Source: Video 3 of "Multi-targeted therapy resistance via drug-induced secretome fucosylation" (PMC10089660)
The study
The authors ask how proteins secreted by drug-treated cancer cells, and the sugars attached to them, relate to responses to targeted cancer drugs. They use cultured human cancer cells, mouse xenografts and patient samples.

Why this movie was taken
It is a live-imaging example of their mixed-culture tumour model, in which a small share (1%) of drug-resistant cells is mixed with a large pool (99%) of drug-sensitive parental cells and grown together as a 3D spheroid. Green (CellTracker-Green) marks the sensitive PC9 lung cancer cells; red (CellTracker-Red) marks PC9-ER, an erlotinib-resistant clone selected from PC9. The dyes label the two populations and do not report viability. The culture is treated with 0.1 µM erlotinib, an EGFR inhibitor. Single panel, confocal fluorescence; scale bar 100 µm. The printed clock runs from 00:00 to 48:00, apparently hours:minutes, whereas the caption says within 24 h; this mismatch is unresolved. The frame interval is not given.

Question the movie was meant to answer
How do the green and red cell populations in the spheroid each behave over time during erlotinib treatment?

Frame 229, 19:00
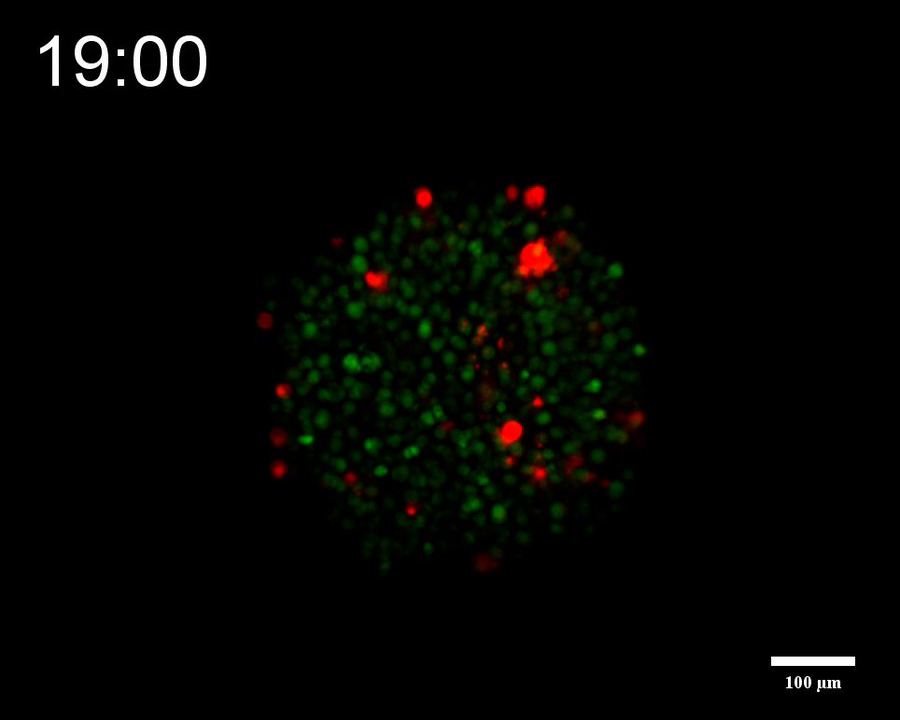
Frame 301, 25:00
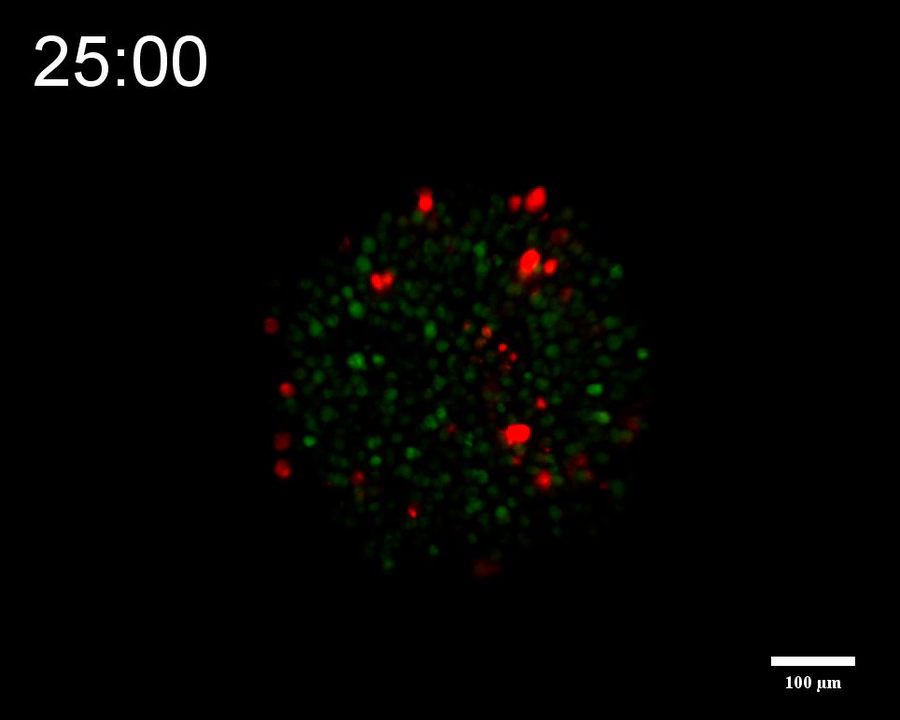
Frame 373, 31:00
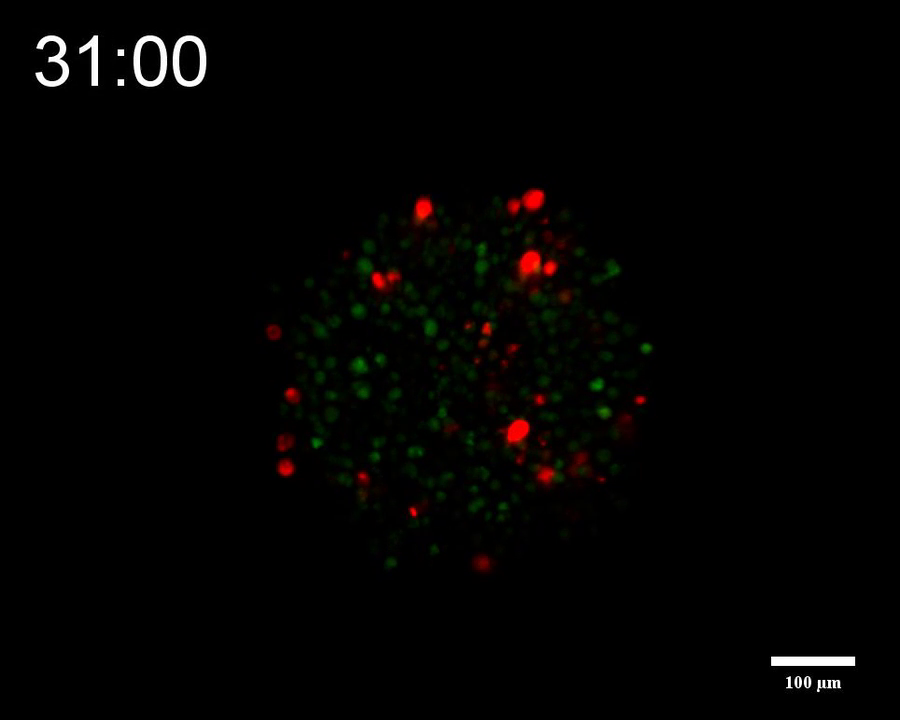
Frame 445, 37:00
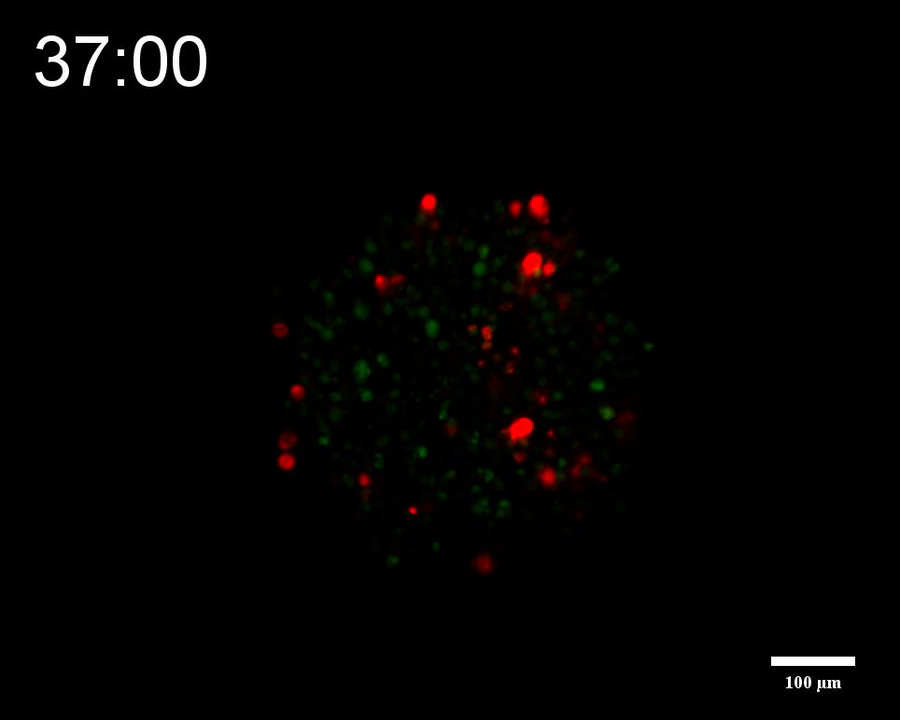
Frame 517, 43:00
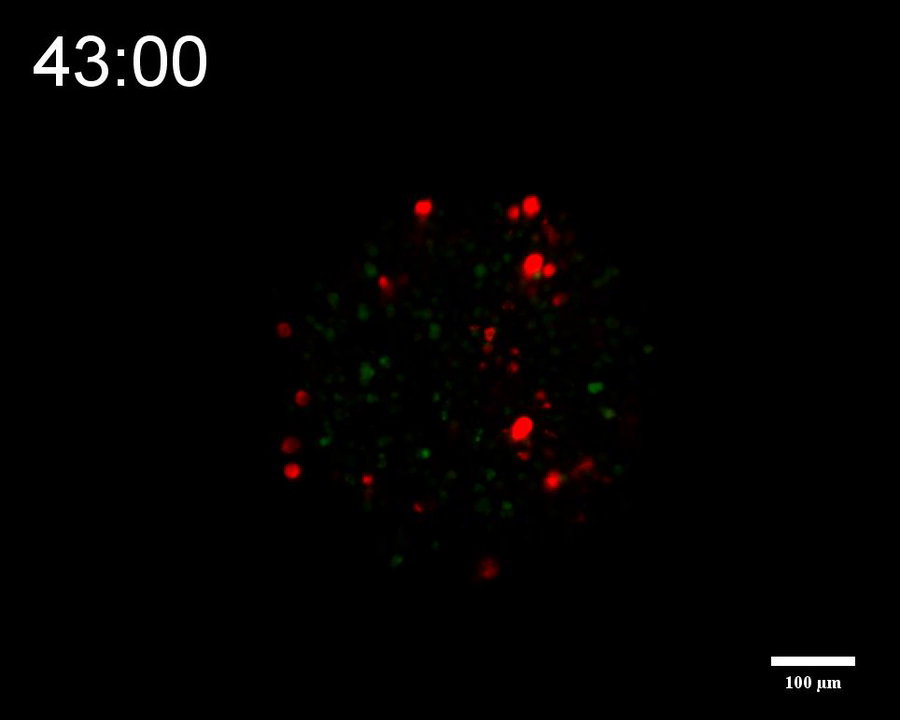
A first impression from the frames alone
Vigorous blebbing followed by a smooth body that persists for about a day. Seen: two smooth lobes until about 15:30, knobbly outline by 19:00, an irregular inward tail at 21:00, loss of about a third of outlined area by 22:00, then a smooth bright body with a small neighbour that lasts to 48:00. Known: vigorous surface blebbing can precede apoptosis, and cells can sometimes recover from partly executed apoptosis. Inference: either one resistant cell came close to dying and recovered while shedding cytoplasm, or one partner died beside a survivor. Recovery in a drug-resistant cell under drug would be worth documenting. The dye cannot separate the two readings.

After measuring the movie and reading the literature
Red cell pair swells, breaks up beside survivor
In one drug-treated tumour ball, one of two touching drug-resistant red bodies swells, turns knobbly and ends at about half its size while the larger body beside it changes much less, so what looks like recovery from near-death is more likely a break-up, or a separation of small cells, next to a survivor.

This rests on one event in one movie, without nuclear, caspase or viability labels and with no known depth. It can show what changed in outline, not why.

What is seen. Two bright PC9-ER lobes sit just inside the rim. New images come every 30 minutes, so single blebs cannot be resolved. The cluster is quiet at 10-15 h (731 px², outline change 0.08 per step). At 18:30-21:30 it reaches 958 px², solidity falls to as low as 0.84 and outline change rises to 0.22; a second large cluster stays flat over those hours and drift is below half a pixel. By 22:30 there are two smooth bodies of 425 and 148 px², both present at 48:00. The full sequence occurs in 1 of 5 long-tracked red objects.

Does the smooth body recover from blebbing? Probably not. Before the event the lobes measure 437 and 271 px²; at 22:00 the bodies measure 441 and 155. With a green cell between them as landmark, and across five thresholds, the western side loses 8-16% and the eastern side 37-72%. The large body is therefore mainly the earlier western lobe (0.7).

What speaks against this. The western side is not untouched. The landmark moves, so its western area rises to 556 px² at 15-17.5 h. A lower-left knob of 47-112 px² appears at 19:00-21:00, and the detached tail starts there. The outlines merge for about two hours and the fits fail. The swelling by about 230 px² is not explained by fragmentation alone.

A bright fragment then appears about 55 µm inward by 22:00, stops near the centre and is lost after 25:00; its path is not smooth and it may be two objects. At the second cluster, small bodies arrive at 13:00 as extra red (439 to 575 px²) and leave by 18:00, with the main body nearly unchanged. That supports small mobile or out-of-plane cells as a serious rival (0.35) to death of the eastern lobe by fragmentation (0.4). Recovery of one cell is not excluded (0.08).

The H1993 movies give no usable test (0 of 2). The figures I opened plot populations, with live imaging of H1993 only; Methods were not reached. The nearest opened work follows marked cells through recovery, usually after stimulus removal. What is left is one unlabelled example of a known kind.

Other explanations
1. The eastern lobe was several small cells, or small cells pass through the plane; one stays and one moves inward (0.35). For: compact bright pieces; area overshoot; at the second cluster total red rises from 439 (12:30) to 575-602 (13:00-14:00) while small bodies appear, then the main body is back at 387-410 and the pair leaves the plane by 18:00, i.e. extra material arrives rather than being cut off the cluster (main body about 440 to 400, a loss of about 8%). Against: the eastern lobe ends at about half size; 55 µm in 30 min, if it is one object, is fast for a carcinoma cell.
2. Recovery of one cell after partial apoptosis (anastasis) (0.08 in total). For: smooth body or stub persists for 26 h, and the western side took some part. Against: the western lobe's size before and after differs by only 8-16%; the stub shrinks from about 102 to 62 px² at the higher cut and never regrows.
3. Division of the eastern lobe (0.05). Against: hours of irregular outline, small products that do not grow.
4. Several cells overlapping in depth give the knobbly outline without any blebbing (0.1, overlaps with 1; depth unknown).
5. Drift, focus or duplicate frames (0.02-0.03): drift is below half a pixel around the event; the second cluster stays 407-427 px² over 15.5-26 h.

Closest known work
Nearest opened: PMC6170572 (passages), a review of anastasis; HeLa and other lines recover after blebbing, shrinkage and fragmentation, typically after the stimulus is washed out, and fragments can re-fuse. Same: knobbly phase, then a lasting body. Different: there the same cell is followed with nuclear, mitochondrial or caspase markers; here identity is inferred and the lasting body mostly matches an earlier lobe.
PMC10313691 (passages): colorectal cancer cells survive caspase activation after drug removal, with a lasting caspase record and live imaging; here there is no reporter and no stated drug removal.
PMC7478813 (opened, words bleb/apopto/time-lapse not found): erlotinib-resistant outgrowth in patient lung spheroids, population level.
Titles and openings only, not opened: PMC9337749, PMC4328143, PMC8253594, PMC12784968 (bleb-based motility); PMC5655817.
Left as new: only one unlabelled example of such a break-up or separation in a resistant clone under erlotinib in a spheroid.

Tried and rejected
First crop missed the cluster. Watershed fused the lobes in many frames. Ellipse fits unreliable at 18:30-20:30. Red sums not used as a dye budget because of saturation. A rim-cell track failed. Video 2 scan gave constant shape change and no clean test. An earlier wording, that the partner stays 'untouched', was dropped after the threshold test; so was the reading of the second cluster as shedding pieces of itself.

